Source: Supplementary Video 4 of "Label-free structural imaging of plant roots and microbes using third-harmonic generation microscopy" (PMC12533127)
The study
The authors grow live plant roots in small transparent growth chambers (EcoFABs) and image roots and microbes with a 1300 nm laser, collecting third-harmonic generation (THG, label-free) and three-photon fluorescence (3PF) at the same time.

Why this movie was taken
It is part of the work on root-microbe interactions. An Arabidopsis thaliana (Col-0) root was inoculated at the seed stage with two strains of the bacterium Pseudomonas simiae, one expressing GFP and one without a fluorescent label (the paper calls the GFP strain wild type and the unlabelled one mutant; its methods describe the strains differently). Green is 3PF, mainly GFP. Gray is THG, which arises where optical properties change, such as the cell walls of plant cells and bacteria, so it is not specific to either strain or to bacteria. Single panel, time-lapse xy imaging at 1.1 Hz (about 0.9 s per frame); printed clock 0.0 to 163.8 s. Scale bar 20 µm.

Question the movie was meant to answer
What do individual bacteria, labelled and unlabelled, do near the root surface over time?

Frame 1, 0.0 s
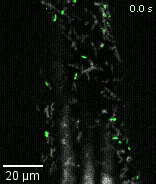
An Arabidopsis root is sharing its surface with two strains of *Pseudomonas simiae*. In other work, this rhizobacterium swims with flagella, follows nutrients exuded by roots and attaches to epidermal walls, where cells can divide into microcolonies. The movie asks which individuals stay attached, which move, and whether the labelled and unlabelled strains differ.

The root is already colonised. GFP-expressing cells appear as compact rods about 2-3 µm long, mostly single or in small groups, and some also give THG signal. Many more rod-like THG structures lack GFP. These are probably mostly the unlabelled strain, although weakly expressing GFP cells or plant wall fragments could look the same. Several such rods meet in a branched cluster near mid-root, perhaps cells touching end to end. Bacteria of both kinds line the root's flanks and are scattered across its face.

The broad lengthwise THG bands, roughly 10 µm apart, are probably the outer walls of neighbouring epidermal cell files, grazed by this thin optical section. Cells elsewhere on the curved surface would then be out of view. One frame cannot separate anchored from swimming cells. At about 0.9 s per frame, attached cells should hold position, while fast swimmers may appear only once.

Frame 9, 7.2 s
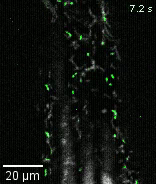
The bacterial population turns over within seconds while the root beneath it stays put, so most of the change comes from cells moving, not from root drift. Many GFP cells occupy a spot on the root face for a single frame, consistent with flagellar swimming in and out of the thin section; identities cannot be followed across 0.9 s gaps. Others hold position: a GFP cell beside the branched cluster pivots but barely leaves its place, and a clump on the root's flank persists, suggesting attachment, perhaps by one end in the pivoting cell. Another arrives above the cluster at about 3.6 s, shifts roughly a cell length, then stays to 7.2 s: a pause or early attachment.

GFP-negative rods also rearrange. The cluster's core endures while its left arm disperses and rods regroup at new angles, supporting bacteria rather than plant wall there. Both GFP-positive and GFP-negative groups thus seem to contain mobile and settled cells, though THG alone cannot assign strain.

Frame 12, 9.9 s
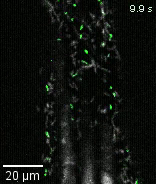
The root surface keeps exchanging visitors around a smaller resident population. The GFP cell that paused above the branched cluster at 3.6 s stays within about 1 µm through 9.9 s, so its stop has become a hold of more than six seconds. At 9.9 s another GFP cell lies between it and the cluster, too new to judge. A V-shaped GFP pair above the cluster and a GFP rod against its right arm each last one frame, and several GFP cells gather below it at 9.0 s, then mostly vanish. Such brief visits fit swimming through the section, not stable adhesion.

The pivoting GFP cell beside the cluster keeps its place, as do several along one flank, supporting attachment. Around one of these, GFP-negative rods regroup, so cells with and without GFP signal can sit side by side. A GFP clump on the opposite flank breaks up. The cluster's core endures while its arms rearrange, probably as loosely tethered outer cells swing, leave or are replaced.

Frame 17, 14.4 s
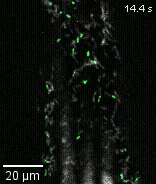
The branched cluster gains a GFP member, so it is a site where cells can gather as well as leave. A GFP rod just above its left arm at 9.9 s lies along the arm by 10.8 s. GFP signal then shifts about 4-5 µm to the junction by 12.6 s and stays there. If this is one cell, it moved at only 1-2 µm/s, far slower than free swimming in other flagellated pseudomonads. It was probably held back by contact with neighbours or the wall, although successive visitors could look the same. The GFP-negative left arm also becomes more continuous, probably as rods line up again.

The GFP cell above the cluster now looks more like a tethered resident than a brief visitor: it turns for six frames while barely leaving its place. Another near the flank also changes angle without leaving. Most GFP cells farther up the root face still turn over between frames, so swimming and surface retention continue together.

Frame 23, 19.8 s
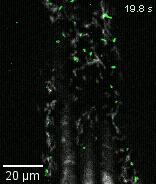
The upper root face holds settled cells amid the swimmers: at least three GFP cells keep their places for the whole interval. One, beside a GFP-negative rod, has been there since 3.6 s; another, toward the flank, changes angle in place. The tethered cell above the branched cluster keeps turning and drifts only about 1 µm. Turning without leaving fits attachment at one point, probably by a pole or flagellum, though the molecules cannot be seen.

The cluster itself is not firmly anchored. Since 0.0 s it has slid about 3.5 µm toward the root's narrowing end, probably the tip, at roughly 0.2 µm/s. The epidermal bands creep the same way at only about 0.045 µm/s, so the cluster moves over the wall, perhaps in a mobile mucilage layer or pulled by its own cells. Its left arm now holds together.

GFP at its junction lasts to about 17-18 s and is largely lost by 19.8 s while the THG framework persists: that member probably left, tilted or dimmed. Other GFP cells come and go. A loose arc of GFP-negative rods farther down at 19.8 s is too new to call an assembly.

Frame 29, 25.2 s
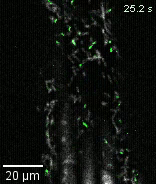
Two GFP cells above the branched cluster move into lasting contact, so surface-held bacteria can also meet neighbours. They start about 4 µm apart, close in by 21.6 s, are joined briefly by what looks like a third, then from 23.4 s stay together in an end-to-end line about 4 µm long. The group also shifts roughly 2-3 µm away from the cluster, so the "tethered" cell is held loosely. Chance contact between swinging cells is a likely cause; growth is far too slow.

Three GFP residents higher up still hold their places, supporting attachment. Near them, a GFP cell reaches a previously GFP-negative THG patch at 24.3 s and remains at 25.2 s.

The cluster's core endures, but its left arm breaks up again as rods rearrange. Faint GFP keeps showing at the junction, so the earlier member may have tilted or sunk partly out of the section rather than left. The loose arc farther down has dispersed, so it was not a stable assembly.

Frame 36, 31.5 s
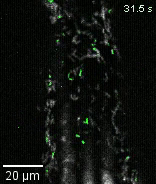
The surface-held GFP pair above the branched cluster stays together for another six seconds but bends from a straight line into an elbow, so the two cells are probably in flexible contact rather than joined rigidly. At 30.6 s GFP appears on the cluster's right arm, and at 31.5 s a GFP cell lies between arm and pair; too brief to call a bridge.

The three residents higher up hold their places. The GFP cell that had reached a THG patch near them is gone by 26.1 s, so it was a visitor.

A boxy, mostly GFP-negative group on the flank carries stronger GFP from 28.8 s to 31.5 s, its position shifting within the group, which suggests GFP cells entering or tilting into view.

Farther down, a GFP cell stays within roughly 5 µm in every frame, perhaps one loosely held cell or successive visitors; others join nearby by 31.5 s. A hooked GFP shape below the cluster may be a rod turning during the scan.

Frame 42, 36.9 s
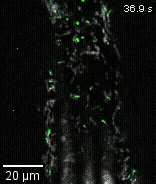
A GFP cell docks onto an existing GFP-negative group, so settled bacteria, or the site holding them, can retain newcomers. GFP rods appear successively closer to a U-shaped THG group below the branched cluster at 32.4-33.3 s; from 34.2 s one lies against it and stays. These could be successive cells, and THG cannot prove that its partners are the unlabelled strain.

Farther down, one GFP cell can be followed from 32.4 s within about 2-3 µm, favouring the earlier idea of a loosely held cell over successive visitors. A neighbour creeps steadily at roughly 0.7 µm/s from 33.3 s, too slow for free swimming and probably slowed by surface contact. A third holds for three frames, then disappears from its place.

In the boxy flank group, GFP persists and turns to lie along one side, suggesting a resident rather than repeated arrivals. The elbow-shaped pair is no longer recognisable, so that contact was probably temporary.

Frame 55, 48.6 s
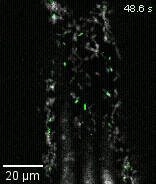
GFP-expressing cells become scarcer at the root: about 18 per frame up to 43 s, about 12 from then to 48.6 s, against 22 at the start. One-frame visitors have also dropped, from about 9 to 3 per frame, without growing dimmer, so fewer swimmers cross the section, or the section has shifted. Residents dim where they sit while flank THG strengthens, so bleaching probably contributes.

A slow GFP cell low on the root face is captured: it covers about 3 µm between 36.9 and 38.7 s, then by 40 s holds within about 1 µm until 48.6 s. It is probably the cell I described as creeping, so slow movement in surface contact can end in retention.

The branched cluster reorganises as it slides, now about 9 µm tipward of its start. Its GFP-negative left arm shortens and tilts from about 43 s, turning the bar into a cup by 48.6 s; rods probably pivot about contacts at the junction.

The U-shaped group moves only with the wall, so it is better anchored. GFP leaves its base by about 45 s, so that docking was probably reversible, though bleaching could look the same. A THG patch above the cluster shows GFP in isolated frames, at 36.9 and 39.6 s, which fits visits rather than residence.

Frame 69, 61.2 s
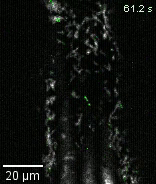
Retention on the root now includes holds lasting tens of seconds, partly hidden by fading. The captured GFP cell low on the face keeps its place from about 40 s through 61.2 s while its GFP halves roughly every 8 s; steady dimming in place fits photobleaching better than departure. Bright GFP cells on the mid-face at 48.6 s lose their places within seconds, so those were visitors. Toward the flank beside the branched cluster, a GFP signal shifts about 3-4 µm from 48.6 to 53.1 s, then stays within roughly 1 µm until 59.4 s while changing shape, like a slowed cell pivoting on a contact. At 61.2 s only THG marks the spot.

The cluster's slide is ending: after about 11 µm its cup lies against the THG-bright network nearer the tip. A GFP-negative rod comes closer to its junction between 53.1 and 54.9 s and stays, suggesting recruitment. About 13 µm behind it, other GFP-negative rods gather into a second, star-shaped cluster by about 60 s.

Lower down, GFP recurs at one spot from about 54.9 s, two rods lie side by side at 59.4 s, and an end-to-end line about 4-5 µm long appears by 61.2 s. Colliding cells are likelier than division at this speed, though successive visitors are possible.

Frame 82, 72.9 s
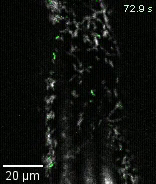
Slow, loosely held cells dominate this interval, and one appears to join the second, star-shaped cluster. A weak GFP signal beside it creeps about 3.5 µm toward it from 63.0 to 71.1 s, then lies along its nearest arm through 72.9 s. At roughly 0.4 µm/s this is far slower than free swimming, so the cell was probably dragged, or pulling itself along, in surface contact. Successive visitors are less likely given the steady approach.

The original branched cluster, now at the edge of the tipward network, folds from a cup into a compact THG-bright group by about 71 s. Bright GFP beside it at 66.6 s is gone by 69.3 s, probably a brief visitor, while faint GFP at its tipward end persists. Its slide ended in contact with other bacteria, so moving assemblies can be stopped and absorbed by a denser, slower one.

The GFP pair lower down persists but swivels and shifts about 2-4 µm, its two cells moving unequally and one dimming. This fits separate cells in loose contact, not a dividing cell. New arrivals are also held: one GFP cell stays on the flank from 69.3 s, and another nearer the tip pivots in place from 71.1 s.

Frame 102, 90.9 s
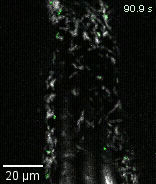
A GFP pair on the lower mid-face comes apart, and one cell, if it is the same one throughout, creeps on alone. GFP signal advances about 8 µm from 72.9 to 90.9 s, fastest around 80-84 s at up to roughly 1 µm/s, then slower. It heads tipward, as the sliding clusters do, so shared transport by flow or a moving mucilage layer could carry it; uneven speed also suggests repeated surface contact and release. The separation further supports loose contact over division.

The star-shaped cluster loses GFP from its arm by about 79 s, through departure or bleaching. It flattens and that arm shortens by 90.9 s while the core endures.

On one flank, a GFP cell pivots against its THG neighbour without leaving. The one below keeps its place within about 0.5 µm while its GFP falls smoothly to under 5% between 73 and 91 s, leaving a faint rod. Such a decline without movement is probably photobleaching, though tilting is not excluded. Farther down that flank, GFP appears by 84.6 s, shifts 2-3 µm and stays against a GFP-negative group from 88.2 s: a possible new docking.

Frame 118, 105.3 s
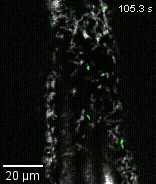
One rod shows how slowly a surface-held cell can travel, and how its label can vanish before it does. The creeping cell from the lower mid-face remains in view, now lateral to the star-shaped cluster. It carries GFP at 90.9 s, dims by 95.4 s, then advances about 3-4 µm as a mostly THG-only rod at roughly 0.3 µm/s. GFP shows again briefly at 96.3 s, possibly from a passing cell, and tints it by 102.6 s; at 105.3 s a bright GFP cell lies at its end. Dimming without loss of THG warns that some "GFP-negative" rods may be labelled cells that have tilted or bleached.

The star-shaped cluster shifts about 2 µm tipward and loses the rest of its arm. It slides faster than the root wall beneath, so it too is only loosely anchored, and its motion resembles the creeping rod's. A shared moving layer is as possible as individual crawling.

On the flank, GFP still marks the sites occupied at 90.9 s lower down, supporting the docking there, while new GFP cells hold on both flanks nearer the tip from 100.8 s. Brief bright rods elsewhere are probably swimmers.

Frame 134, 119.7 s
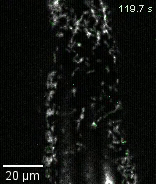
Docking now lasts longer in places, and GFP dims as cells stay, so weak GFP need not mean departure. On the lower mid-face, a GFP rod lies against a GFP-negative rod by 108.0 s, forming a V. It may be the cell seen nearby at 105.3 s. The contact holds until 119.7 s while the GFP shrinks to a weak tip on a bright THG spot. Tilting upright could explain the compact shape, but GFP fading at undiminished THG fits photobleaching at least as well.

Near the tipward network, another GFP cell shifts about 2 µm by 109.8 s, then stays and also becomes a compact THG-bright spot. Two GFP cells keep their places low on the flank from 108.0 s.

A thin THG line about 15 µm long sharpens from the flank toward the docked cell. Its flank end stays still while the epidermal bands slide tipward, so it is probably not one of those walls; several rods aligned end to end fit better. It also suggests that bacteria on this flank are not fixed to the moving epidermis.

Bright GFP rods elsewhere still appear briefly, fitting swimmers, while the star-shaped cluster curls into a cup.

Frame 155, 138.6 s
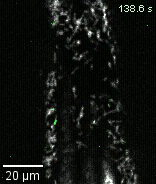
Three GFP-tagged cells lose their GFP signal while their THG structures stay, so losing GFP again does not mean leaving. The docked cell on the lower mid-face and the compact cell near the tipward network fade by about 135 s. The creeping rod followed since 72.9 s fades by 129.6 s, yet can be followed as it drifts about 2 µm more. Persistent THG makes photobleaching of cells held under the laser the likeliest cause, especially as newly arriving GFP cells remain bright. Some "GFP-negative" residents are therefore probably labelled, at least here.

A GFP-negative rod below the star-shaped cluster creeps about 5-6 µm toward it, roughly 0.3 µm/s, matching the earlier surface-held rod in pace and tipward direction. The cluster's cup opens and its right arm lengthens.

Beside the thin THG line's flank end, GFP stays within 2-3 µm from 122.4 s, apparently joined by a second cell at 129.6 s, suggesting local retention. The line bends and partly breaks, favouring aligned bacteria over wall. Bright GFP cells elsewhere remain brief visitors; two on one flank at 138.6 s are too new to call docked.

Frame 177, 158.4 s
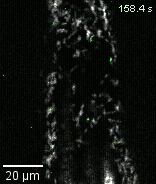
The bacterial framework stays on the root but keeps remodelling. The star-shaped cluster's open cup folds into a compact clump by about 152 s, and its right arm shrinks to a faint, separate remnant. Its rods have probably pivoted inward or tilted upright, though loss of outer cells is possible. The GFP-negative rod creeping toward it becomes too faint to follow, and a second one behind it advances about 2 µm before fading by about 150 s. Neither visibly joins; both may have tilted or left the section.

Of the two flank GFP cells I left open, the brighter one is gone by 142.2 s, a visitor, while the other remains, weaker, through 158.4 s. Beside the thin line, the GFP pair fades by about 140 s while THG persists there, so bleaching is likelier than departure. The line separates into short pieces, further supporting aligned rods.

Bright GFP cells still appear briefly: one overlaps a GFP-negative rod on the lower face at 152.1 s and is gone by 154.8 s, so contact alone need not retain a cell. Those newly beside the tipward network and flank at 158.4 s cannot yet be called attached.

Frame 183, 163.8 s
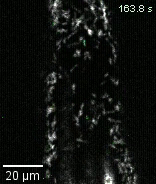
The colony ends as it has behaved throughout: a retained population that keeps rearranging, with swimmers passing among it. Both new GFP cells I left open at 158.4 s lose their places by 159.3 s, so neither had attached there.

Between the tipward network and the star-shaped cluster, a GFP cell at 161.1 s appears to shift about 3 µm, then 1-2 µm per frame, reaching a bright THG spot by 163.8 s as its GFP weakens. If it is one cell, it is slowing on contact and perhaps starting to dock, but the movie ends too soon to tell.

Beside the cluster's compact clump, a GFP-negative group gathers from 160.2 s and persists, splayed like an inverted V, where the right arm had shrunk to a remnant. Rods have probably arrived or tilted back into the section; they may include old arm members or the rods that crept up from below.

A dimming GFP cell lower on the face holds within about 1 µm, while another bright rod appears for one frame at 162.0 s. Mobility and retention thus coexist, but THG alone cannot show whether the two strains differ.

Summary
*Pseudomonas simiae* occupies this Arabidopsis root as a changing population: some cells are held at the surface while others pass through. Many GFP cells appear for one frame, fitting swimmers; others pivot or stay within about 1 µm, some for tens of seconds (40-61 s; 108.0-138.6 s). Held cells fade in place while arriving visitors stay bright, so lost GFP often means bleaching rather than departure.

Bacterial groups also travel. The branched cluster slides about 11 µm toward the root's narrowing end, probably the tip, becomes a cup by 48.6 s, meets a denser network by about 61 s and folds into it. A second, star-shaped cluster forms behind by about 60 s, slides more slowly and becomes a compact clump by about 152 s. One GFP-tagged rod creeps the same way from 72.9 to 129.6 s at about 0.3 µm/s. The wall bands advance at only 0.04-0.045 µm/s.

GFP cells fall from about 22 per frame to fewer than 5 by the last half-minute, most sharply around 43-50 s. THG strengthens on the flanks and tipward network. Two wall bands fade while a third brightens, so changing focus or tilt may contribute.

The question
The movie answers this partly. GFP-labelled bacteria visit briefly (0.0-7.2 s), pivot (14.4-19.8 s), creep (72.9-90.9 s) and dock (108.0-119.7 s). GFP-negative rods persist, regroup, slide and creep, most clearly in the two clusters (0.0-61 s; 60-163.8 s). Labelled and GFP-negative cells sit side by side. In other work, motility genes are prominent among those *P. simiae* needs to colonise Arabidopsis roots [PMC5627942], consistent with swimmers here. Whether the strains differ is not answered: THG cannot identify strain, bleaching turns labelled cells GFP-negative, and fast swimmers cannot be followed between frames 0.9 s apart.

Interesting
1. Root, flank bacteria and mid-face bacteria move at different speeds: wall about 0.045 µm/s (0.16 mm/h), flanks 0-0.02, the first cluster about 0.2. The wall's rate is close to published root elongation, about 0.1 mm/h [PMC10671601], so growth may be sliding the root past bacteria held in mucilage; uniform stage drift cannot explain the differences. Confidence is high for the motion, low for the cause. Bead-marked mucilage and a non-growing root would test it.

2. GFP residents fade, with half-times of about 4-19 s, while THG remains; bright visitors become rarer without dimming. Confidence is high for bleaching as a main cause of resident fading, low for why visitors decline: laser effects, swimmers leaving or a shifted section. Compare unexposed regions and laser powers, with a viability dye.

3. The surface population appears to thicken within three minutes, too fast for division. Recruitment is possible, but most strengthening is gradual and includes existing groups, so focal change may explain much of it. Confidence is low. Repeated z-stacks with counts, and a non-motile mutant, would test this.

